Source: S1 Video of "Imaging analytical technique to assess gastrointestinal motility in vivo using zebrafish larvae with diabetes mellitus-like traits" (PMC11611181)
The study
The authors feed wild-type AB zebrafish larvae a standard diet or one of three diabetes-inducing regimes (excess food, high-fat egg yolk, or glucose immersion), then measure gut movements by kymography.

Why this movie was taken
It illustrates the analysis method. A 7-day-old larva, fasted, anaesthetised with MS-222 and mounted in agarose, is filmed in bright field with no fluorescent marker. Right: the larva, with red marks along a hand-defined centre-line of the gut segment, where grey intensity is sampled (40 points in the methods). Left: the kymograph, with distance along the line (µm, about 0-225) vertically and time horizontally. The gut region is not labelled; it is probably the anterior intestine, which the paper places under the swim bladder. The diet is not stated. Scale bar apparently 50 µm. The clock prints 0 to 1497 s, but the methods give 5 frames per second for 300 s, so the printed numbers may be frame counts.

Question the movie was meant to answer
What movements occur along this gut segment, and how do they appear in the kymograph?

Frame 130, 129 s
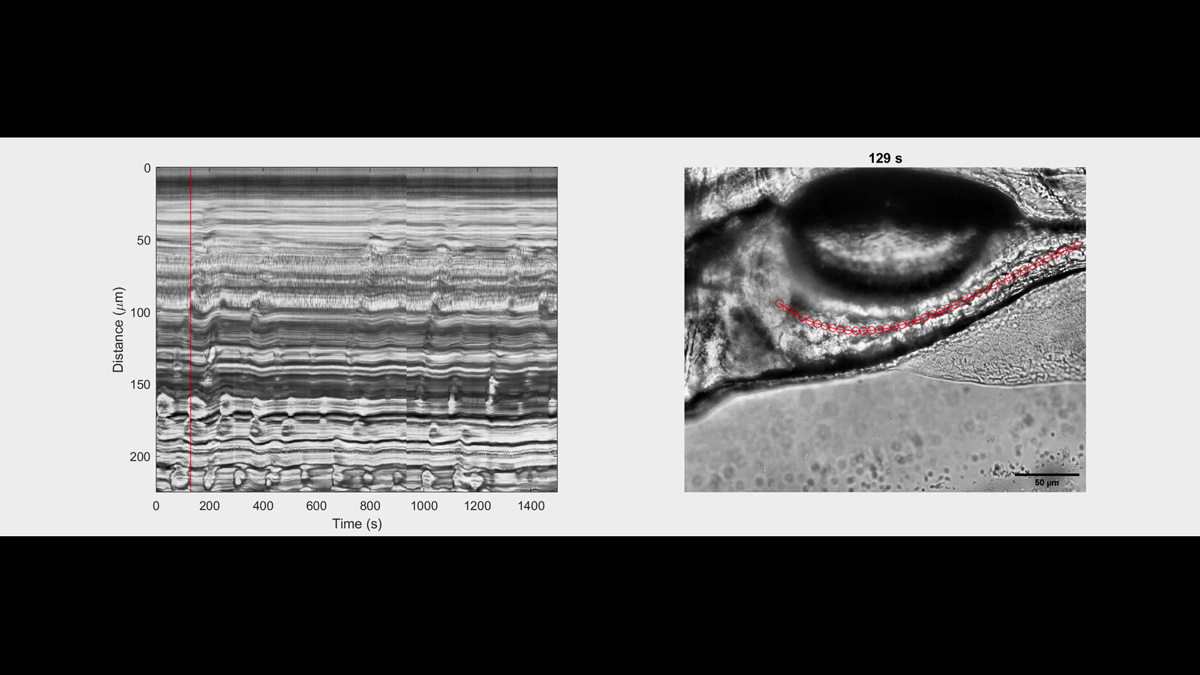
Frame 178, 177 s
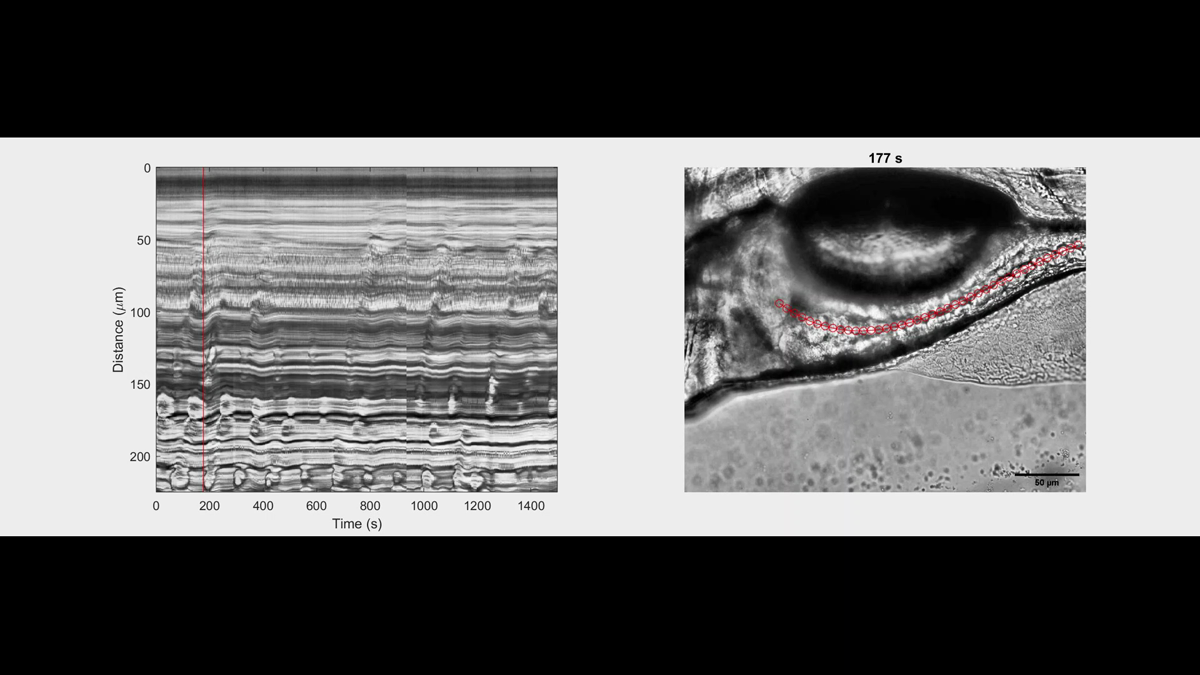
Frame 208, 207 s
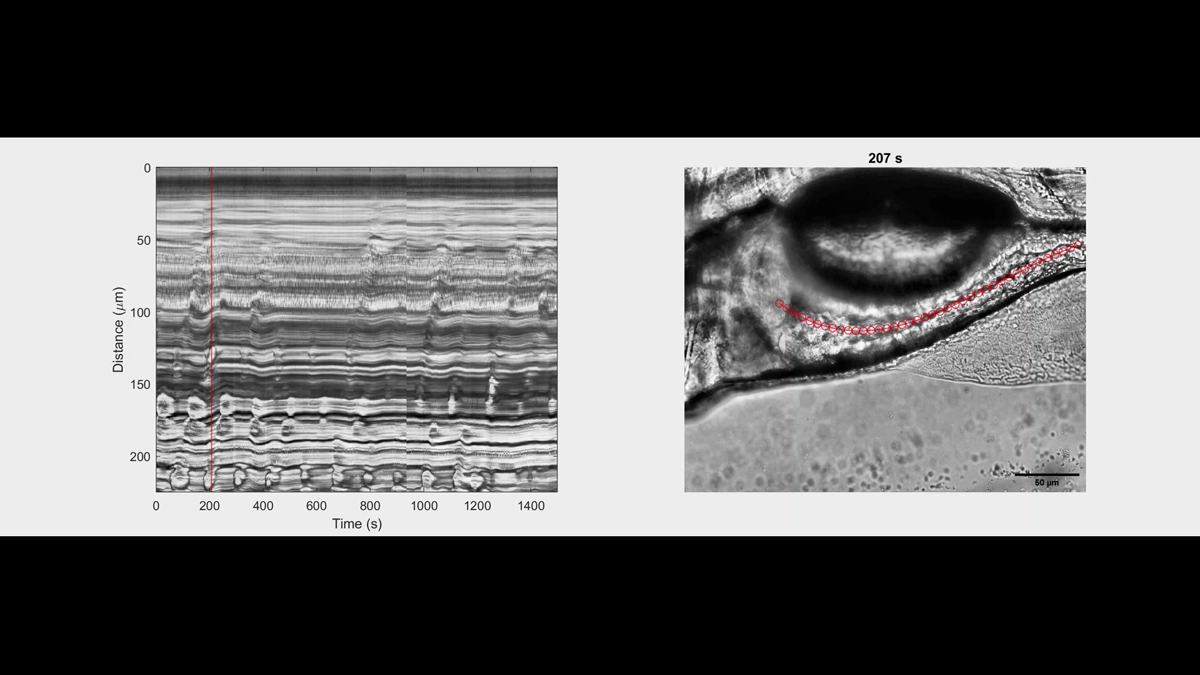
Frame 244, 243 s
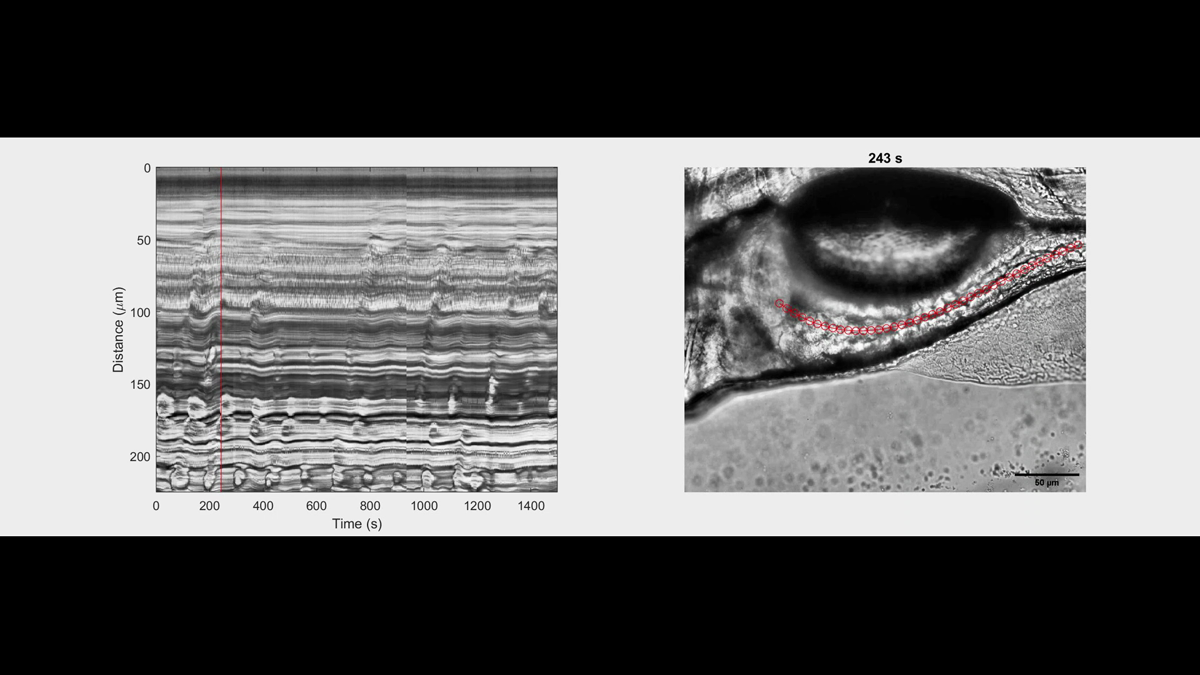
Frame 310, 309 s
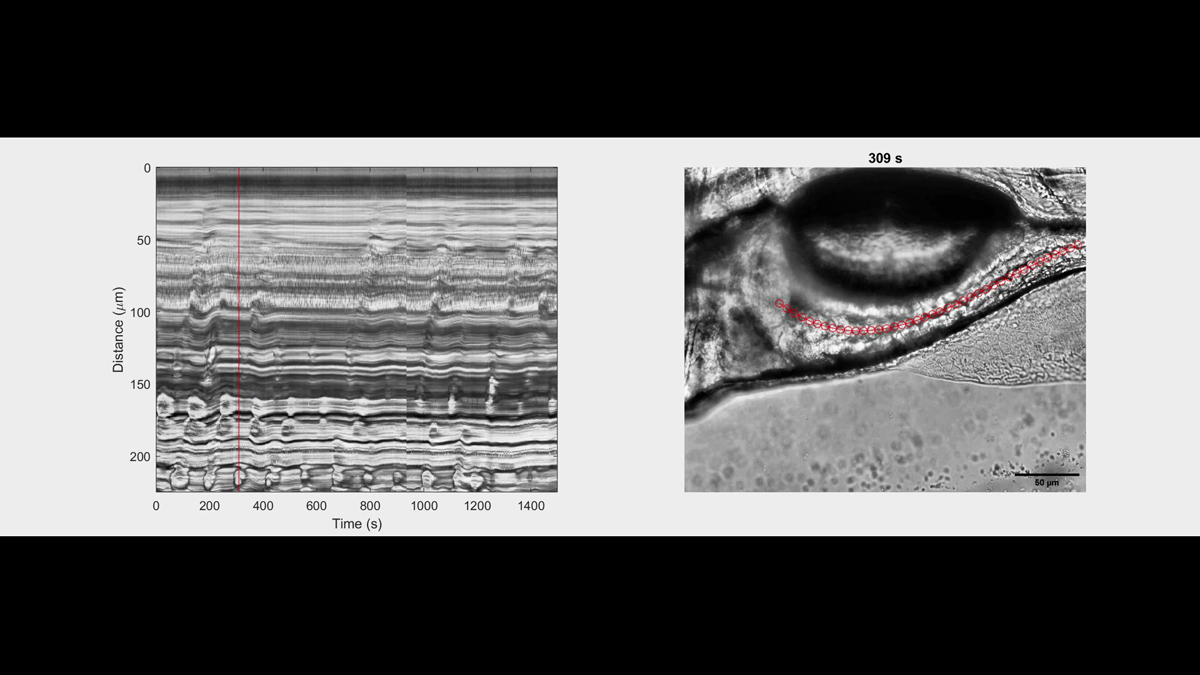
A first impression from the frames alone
Conduction delay may lengthen wave by wave until one beat is dropped, then reset (Wenckebach-like block between gut stretches). Seen: the notes time tailward starts near clock 54, 180, 288, 408, 540, 657, 780, 882, 996 and 1110, and middle passages near 180, 318, 444, 576, 714, 855, 990, 1116, 1248 and 1380. Linked along the traced tracks, the first six delays are about 126, 138, 156, 168, 174 and 198 units. If the start near 780 is the one that fails, the next delays are about 108, 120 and 138, so the lag resets and grows again. The kymograph at 160-175 µm is quiet between about 750 and 970, where a missing wave would fall. Established: coupled oscillators or tissues with different intrinsic rates can show progressive delay and dropped beats, as in cardiac conduction and slow-wave dislocations in mammalian gut. Inference: the faster tailward stretch (about 117 units) drives a slower headward stretch (about 131 units) only imperfectly. Without a drop, one-to-one linking needs the delay to reach about 270 units, which fits poorly with the fast late crossings. The notes' range of 55 to over 100 units for this delay should be recomputed with explicit pairing.

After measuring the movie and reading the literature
Two neighbouring gut stretches beat at different rates
In one young zebrafish, two stretches of gut less than a tenth of a millimetre apart squeeze at slightly different rates, so the lag between their squeezes grows beat by beat; the movie cannot prove it, but two rhythms drifting apart explain this more simply than one stretch driving the other until a beat is lost.

What cannot be settled comes first. This is one larva with 10 tail beats and 11 middle beats, no second movie and no perturbation. A test of whether the middle's timing depends on tail phase gave p=0.09, leaving coupling open.

The first reader proposed that waves from the tailward end take longer and longer to reach the middle until one is lost, as in Wenckebach heart block. The beat times are right. With frames aligned, a 1.4-pixel jump removed and wall approach measured directly, the tail end (220 um) narrows every 117 units and the middle (135 um) every 133. The difference, 15.7 units (95% 10-21), holds before and after the supposed drop, and other settings agree. Delays do grow: 129, 138, 153, 168, 174, 199, 222. If the start near 768 is skipped, they fall to 108.

Two unequal clocks give the same pattern. Unconnected clocks with this jitter produced six rising delays in 76% of simulations, and skipping one fast beat subtracts one tail period. The growing delay is therefore no evidence for driving. Nor is the middle's unbroken rhythm evidence against it: a full reset predicts the same 135-unit interval.

The remaining tests lean towards drift. One of 10 one-to-one links clearly beats time-shifted data and a second is borderline; none of 3 skipped-beat links does. Within 164-136 um, 2 of 11 middle beats do. Five of five middle beats from 315 to 855 are nearly simultaneous over 24 um, though beat 63 is too and does have an incoming wave. The lag grows between 168 and 135 um, but the 768 wave already fades by 180 um, so the loss and the delay are in different places.

Other results cut the other way. The 768 wave is the weakest of 10 at 160-172 um (z 1.1; others at least 1.9), as a dropped beat would be, although a quarter of arbitrary windows are about as quiet. The period rises in grades rather than one clean step, and is uncertain at 142-150 um before clock 750. Waves after 960 look continuous by eye but do not beat controls, so I withdraw any claim of recoupling.

I put drift between unequal rhythms at 60% and Wenckebach-like block at 20%. Frequency steps with drifting phase and ending waves are known in mammalian intestine; slow regular waves are known in larval zebrafish. What is left as new is a local rate difference within about 85 um in one fish. The source paper's text passages and Figs 1, 4, 5, 7 and 8 show no such analysis.

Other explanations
1. Wenckebach-like conduction with the 768 beat dropped: about 20% (raised from 10%). For: rising delays; the 768 wave is the weakest of 10 at 160-172 um; the drop interval matches (135 predicted, 135 seen); p=0.09 phase dependence. Against: 0 of 3 skipped-beat links and at most 2 of 7 earlier links stand out from shifted data; the wave fades tailward of where the delay grows; increments (9, 15, 15, 6, 25, 23) do not shrink. Only one possible drop.

2. One-to-one conduction with delay reaching 270 units: about 5%. For: R2 0.99. Against: links from the third onward are no better than shifted data (p 0.21-0.87); equally expected from drift.

3. Neither, or not resolvable (graded pacemaker field, out-of-plane waves, events below threshold): about 15%. For: graded period by position and weak signal near 150-165 um.

Artefact: under 3% for the two rates, which hold on both sides of the splice and under five flow settings; perhaps 25% for the single dropout, since the splice and low signal fall in the same stretch.

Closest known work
PMC7494877 (opened by keyword; nearest): diameter maps of intestine show frequency steps where coupling is low, every few waves ending as a dislocation, amplitude waning towards it, and phase difference growing slowly then fast. Same: adjacent rates, growing phase difference, a fading wave. Different: intestine is long and many cycles are followed; here a larval fish, about 85 um, one possible dislocation, linear growth.

PMC4740389 (opened by keyword): weakly coupled oscillator model with mouse data; dislocations at points of reduced coupling. Same mechanism class.

PMC8821699 (opened by keyword): larval zebrafish, regular weak movements, 1.7 cycles/min at 7 dpf, 3.2 um/s, caudal, attributed to slow waves. Same slow speed; here 2.3-2.6 per min (if 5 fps) and headward, with a local rate difference not mentioned in the passages read.

PMC11602112 (opened by keyword): contraction frequency of bulb and posterior intestine, no phase analysis in the passages read.

Left as new: only the local rate difference and phase drift within about 85 um of anterior gut in one larva. Searches 13, 15, 19-21, 24, 25 and 29 gave no title or abstract reporting it in larval fish.

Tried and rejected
Intensity kymographs at five offsets were affected by the red marks. Longitudinal strain is confounded by bulk shifts near 200, 360, 840 and 1100. Recoupling after 960 was rejected after a check. The drop interval was rejected as a discriminator after a check. Simultaneity of middle beats was downgraded, because beat 63 is simultaneous yet continuous with an incoming wave. A faster movement scored by the authors was withdrawn after Fig 8. The continuity test detects the visible early waves (51 to 180; 63 and 180), so it can succeed, but it does not single out the later tracks that look continuous by eye (990-1248), so its power is limited and its failures are not proof of absence.

